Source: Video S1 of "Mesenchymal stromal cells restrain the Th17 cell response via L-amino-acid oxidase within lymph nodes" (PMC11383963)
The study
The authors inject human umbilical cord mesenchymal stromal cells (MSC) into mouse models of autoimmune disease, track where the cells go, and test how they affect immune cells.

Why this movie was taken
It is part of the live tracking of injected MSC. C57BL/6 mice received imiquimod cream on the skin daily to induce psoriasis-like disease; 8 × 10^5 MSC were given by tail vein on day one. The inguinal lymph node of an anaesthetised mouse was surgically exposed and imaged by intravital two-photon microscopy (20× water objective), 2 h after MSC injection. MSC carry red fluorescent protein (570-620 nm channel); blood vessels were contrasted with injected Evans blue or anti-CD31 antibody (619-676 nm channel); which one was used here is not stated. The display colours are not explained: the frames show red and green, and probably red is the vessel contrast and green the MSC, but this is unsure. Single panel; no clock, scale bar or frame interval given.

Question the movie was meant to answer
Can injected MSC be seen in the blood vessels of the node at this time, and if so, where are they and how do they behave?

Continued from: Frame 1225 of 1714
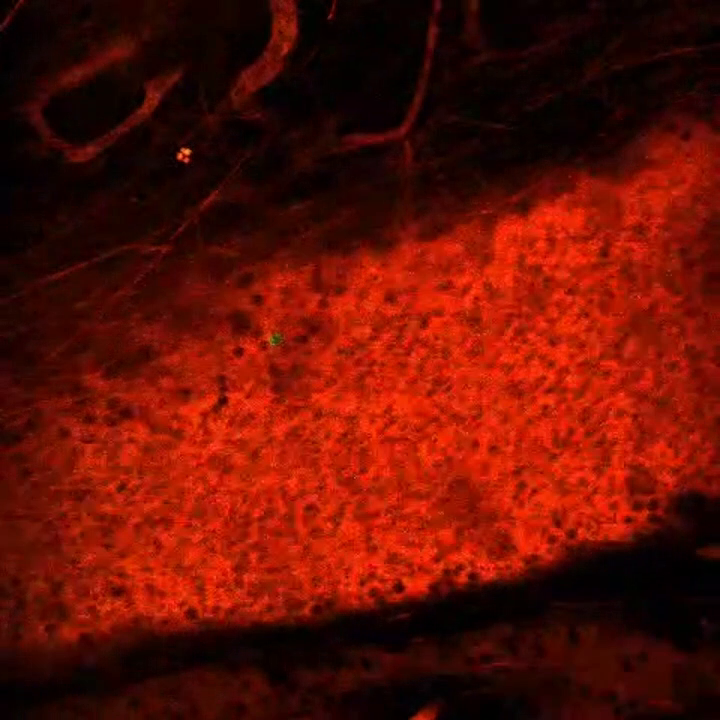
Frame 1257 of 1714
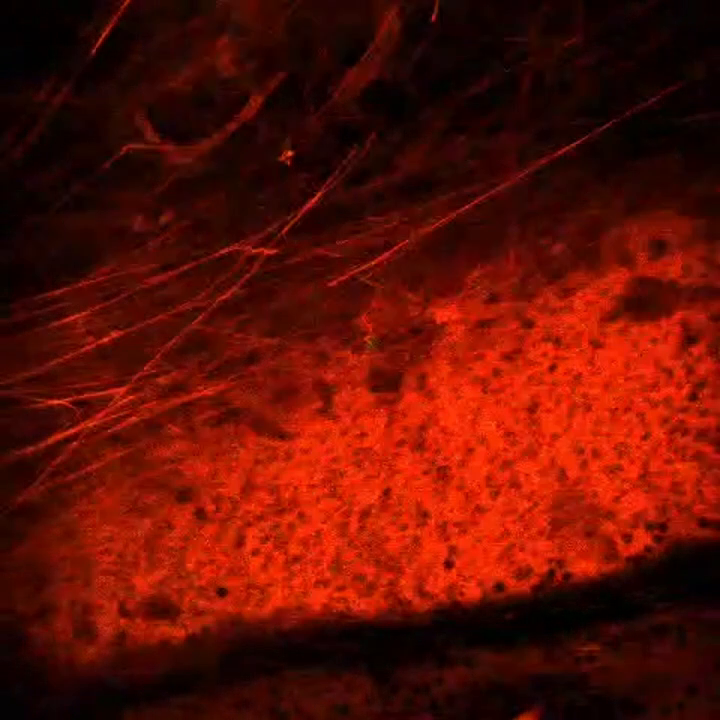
The signal-bearing cell is now effectively held at the vessel wall, pausing as it has done before. Measured from the four-lobed body, its position changes by no more than about half of its own diameter, which is within measurement error. Adhesion bonds are probably outlasting the pull of the flow, though locally weak shear could contribute and repeated views may exaggerate the stall.

Its signal follows depth: nearly absent in the shallowest views, faint as the section deepens, strong when the lumen is widest and the capillary loop sharpens, then faint again. This reversal at one site makes release into the flow very unlikely and places the cell on the sloping roof; which side of the wall it occupies remains unresolved.

A large dark leukocyte further up the trunk keeps its tissue position whenever it is in focus, consistent with firm adhesion. The broad dark patch nearby also returns to its place, favouring a wall fold or adherent clump. Many straight strands now overlie the vessel, probably connective-tissue fibres.

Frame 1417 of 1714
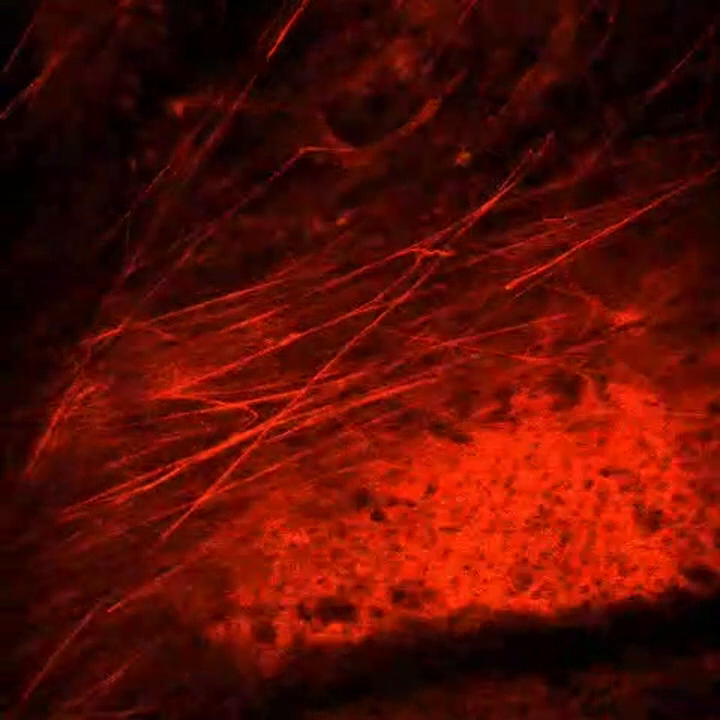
The signal-bearing cell resumes slow travel along the vessel wall, so the stall was a pause, not lasting arrest. Measured against the four-lobed body, it first holds still, then advances about five to six of its own diameters in the usual direction away from the branch, most of it in the middle of the interval, slowing to about half a diameter in the last step where it can be seen. No abrupt skip is visible, so slow rolling through bond turnover fits, but stepwise crawling does too.

The dark leukocytes give a useful contrast. A pair inside the trunk, a single cell near the opposite wall and a clump there keep their places relative to the tissue, consistent with firm adhesion, while the marked cell moves on. Its attachment is therefore probably weaker or shorter-lived than theirs.

Finally the section becomes shallower: fibres sharpen, the filled lumen retreats, and the marked cell disappears. Given its earlier reappearances, this is probably optical loss, though release into the blood cannot be excluded.

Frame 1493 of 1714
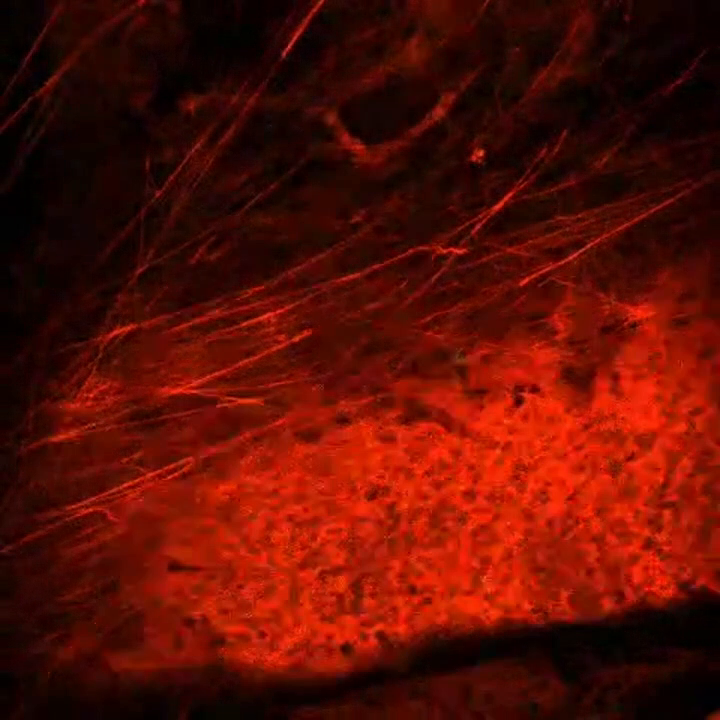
The signal-bearing cell is still at the vessel wall and keeps creeping in its usual direction. It reappears as the section deepens and the lumen fills out, so its last loss was optical and release into the blood is now unlikely. Measured against the four-lobed body, it gains about three of its own diameters over the interval, with no clear skip. Bonds that form and break under the flow would explain this slow rolling, but crawling fits equally well. Its signal weakens in the shallower views and is faint at the end, inside the dim lumen margin, which probably reflects depth and image quality rather than exit.

The leukocyte pair in the trunk and the clump near the opposite wall vanish in deeper sections, yet return to the same tissue positions each time the section becomes shallower. This supports firm adhesion on the sloping roof, and it confirms that many apparent rearrangements of leukocytes come from depth. The marked cell moves past this stable background, so its grip remains the looser one.

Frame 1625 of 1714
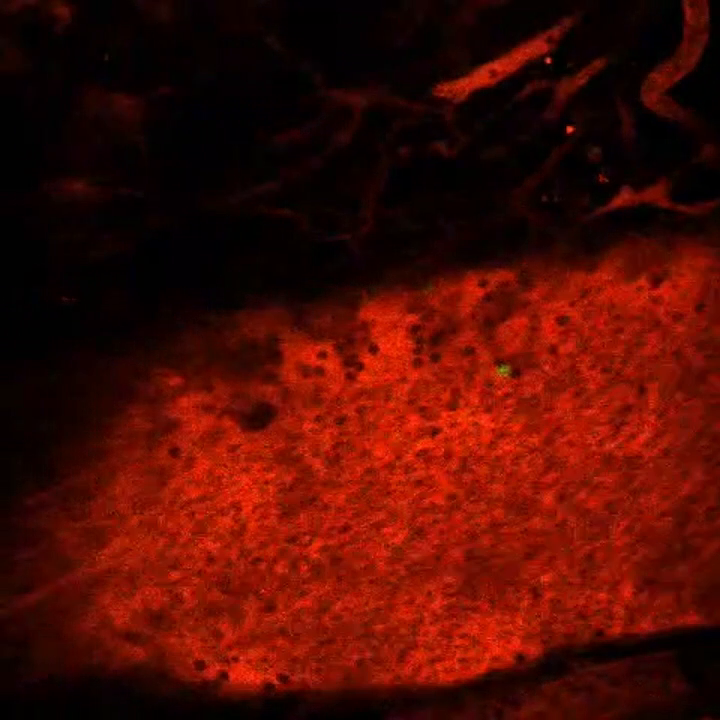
The signal-bearing cell moves quickly forward along the wall, then settles into another long hold. Measured against the fixed capillaries, it lies between five and six of its own diameters further on in its usual direction after a few recorded views early in the interval, in most of which it is out of sight, so a skip cannot be told from a fast roll. Afterwards it creeps only about one diameter, despite large tissue drift. Bonds probably broke and re-formed, consistent with intermittent rolling.

It is faint in the widest, probably deepest, section and brightens among the dark leukocytes as the section shallows, supporting a site on the upper wall. Those leukocytes also return and largely keep their arrangement, consistent with firm adhesion.

A second, smaller signal appears at the trunk's edge in the deepest section and does not move relative to the tissue. It fades as the section shallows, so it probably sits on the side wall: an arrested MSC or fragment, or an autofluorescent perivascular cell. No crossing is visible.

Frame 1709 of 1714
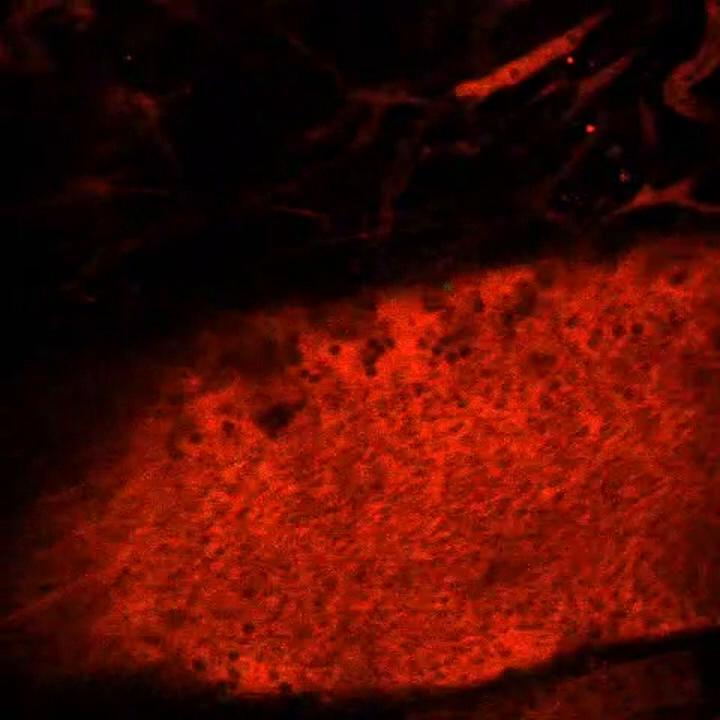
The signal-bearing cell probably lets go of the wall and is carried off by the blood. It first holds its place against the adherent leukocytes, fading in a deeper section and returning, bright, as the section shallows. It then vanishes between one recorded view and the next and does not return, even when views with nearly the same depth and position come back, with the dark patch and the bright lumen lobe beside it. That makes this loss hard to blame on optics, unlike the earlier ones, and too sudden for bleaching. It does not reappear further along the trunk either, so another short slip along the wall is unlikely. A small depth difference remains possible, and no crossing is seen.

Several leukocytes around the bright lobe are rearranged and others appear further along the trunk, so some probably roll or exchange, while the dark patch stays fixed. The small signal at the trunk's edge also stays put, brightest in deeper sections, consistent with arrest at the side wall or a perivascular cell. Overall, the movie supports transient interaction of one probable MSC-derived body with the vessel wall; its identity as an intact MSC remains unproven.

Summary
A large contrast-filled lymph node vessel, probably a venule or small vein with a joining branch, carries crowded red cells while leukocytes line its wall. The movie has no clock, so only frame numbers, about 2 h after injection, can be given. One small body with the probable MSC signal is held back by the wall. It creeps through frames 1–313, makes a fast but continuous run of about seventeen of its own diameters (313–373), then advances away from the branch with pauses and short bursts (778–841, and about five diameters near 1145). It nearly stalls around 1225–1257, resumes by 1417, moves five to six diameters quickly near 1507–1525, holds again, and vanishes just after 1660, probably released. Adhesion bonds that form and fail under flow would explain this, but crawling remains possible for the slow phases. A second body beside the branch stays fixed (1–1049), at or just outside the wall. Most leukocytes keep their places relative to the tissue, as expected of firm adhesion, with slow turnover. A regular depth cycle of about 31 frames, probably breathing, and tissue drift caused most disappearances, and no crossing was seen.

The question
Partly. Probable MSC signal can be seen in a vessel of the node: one body lies over the filled lumen below the branch mouth (frame 1) and moves intermittently along the trunk (1–1660). It therefore interacts with the wall without lasting arrest, and moves far less between views than the blood texture around it. Fixed signals beside the branch (1–1049), at the trunk's edge beyond the fork (from frame 1) and at the trunk's edge late on (1549–1709) could be arrested or perivascular. Identity is not settled, because the bodies are leukocyte-sized and the channel assignment is inferred, although the study's 6 h movie shows the same pairing of filled vessels with small signal-bearing bodies. Without a scale bar, frame interval or depth stack, neither speed nor the side of the wall can be determined. One tracked body cannot give MSC frequency, and no exit is shown.

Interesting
1. The tracked body is about as small as neighbouring leukocytes and seems to roll. Cultured umbilical cord MSC average about 16 µm, with some as small as 6 µm (PMC8832832). In another study MSC did not roll on lung endothelium in flow chambers or in mouse lung, whereas monocytes rolled in the same flow chambers (PMC7933415). It could therefore be a small MSC, a fragment, or a phagocyte carrying MSC material. The size match is fairly sure, its meaning is not. Staining for human markers, nuclei and mouse CD45, with uninjected and dye-only controls, would separate these from autofluorescence.

2. The marked body moves while nearby leukocytes stay fixed to the wall (1257–1493), so its grip is probably weaker or shorter-lived. I am fairly sure of the contrast; the mechanism is a guess. Timed depth stacks, with selectin or integrin blockade, would test rolling against crawling.

3. Leukocytes coat the branch mouth and probably the vessel's roof (1, 877, 913), and most there hold their places from one depth cycle to the next. Low shear or inflamed endothelium could favour adhesion there; imiquimod, surgical exposure or normal node traffic could each contribute. I am fairly sure of the clustering, unsure of its cause. Flow mapping, leukocyte and PNAd labelling, and untreated mice with and without MSC would test this.

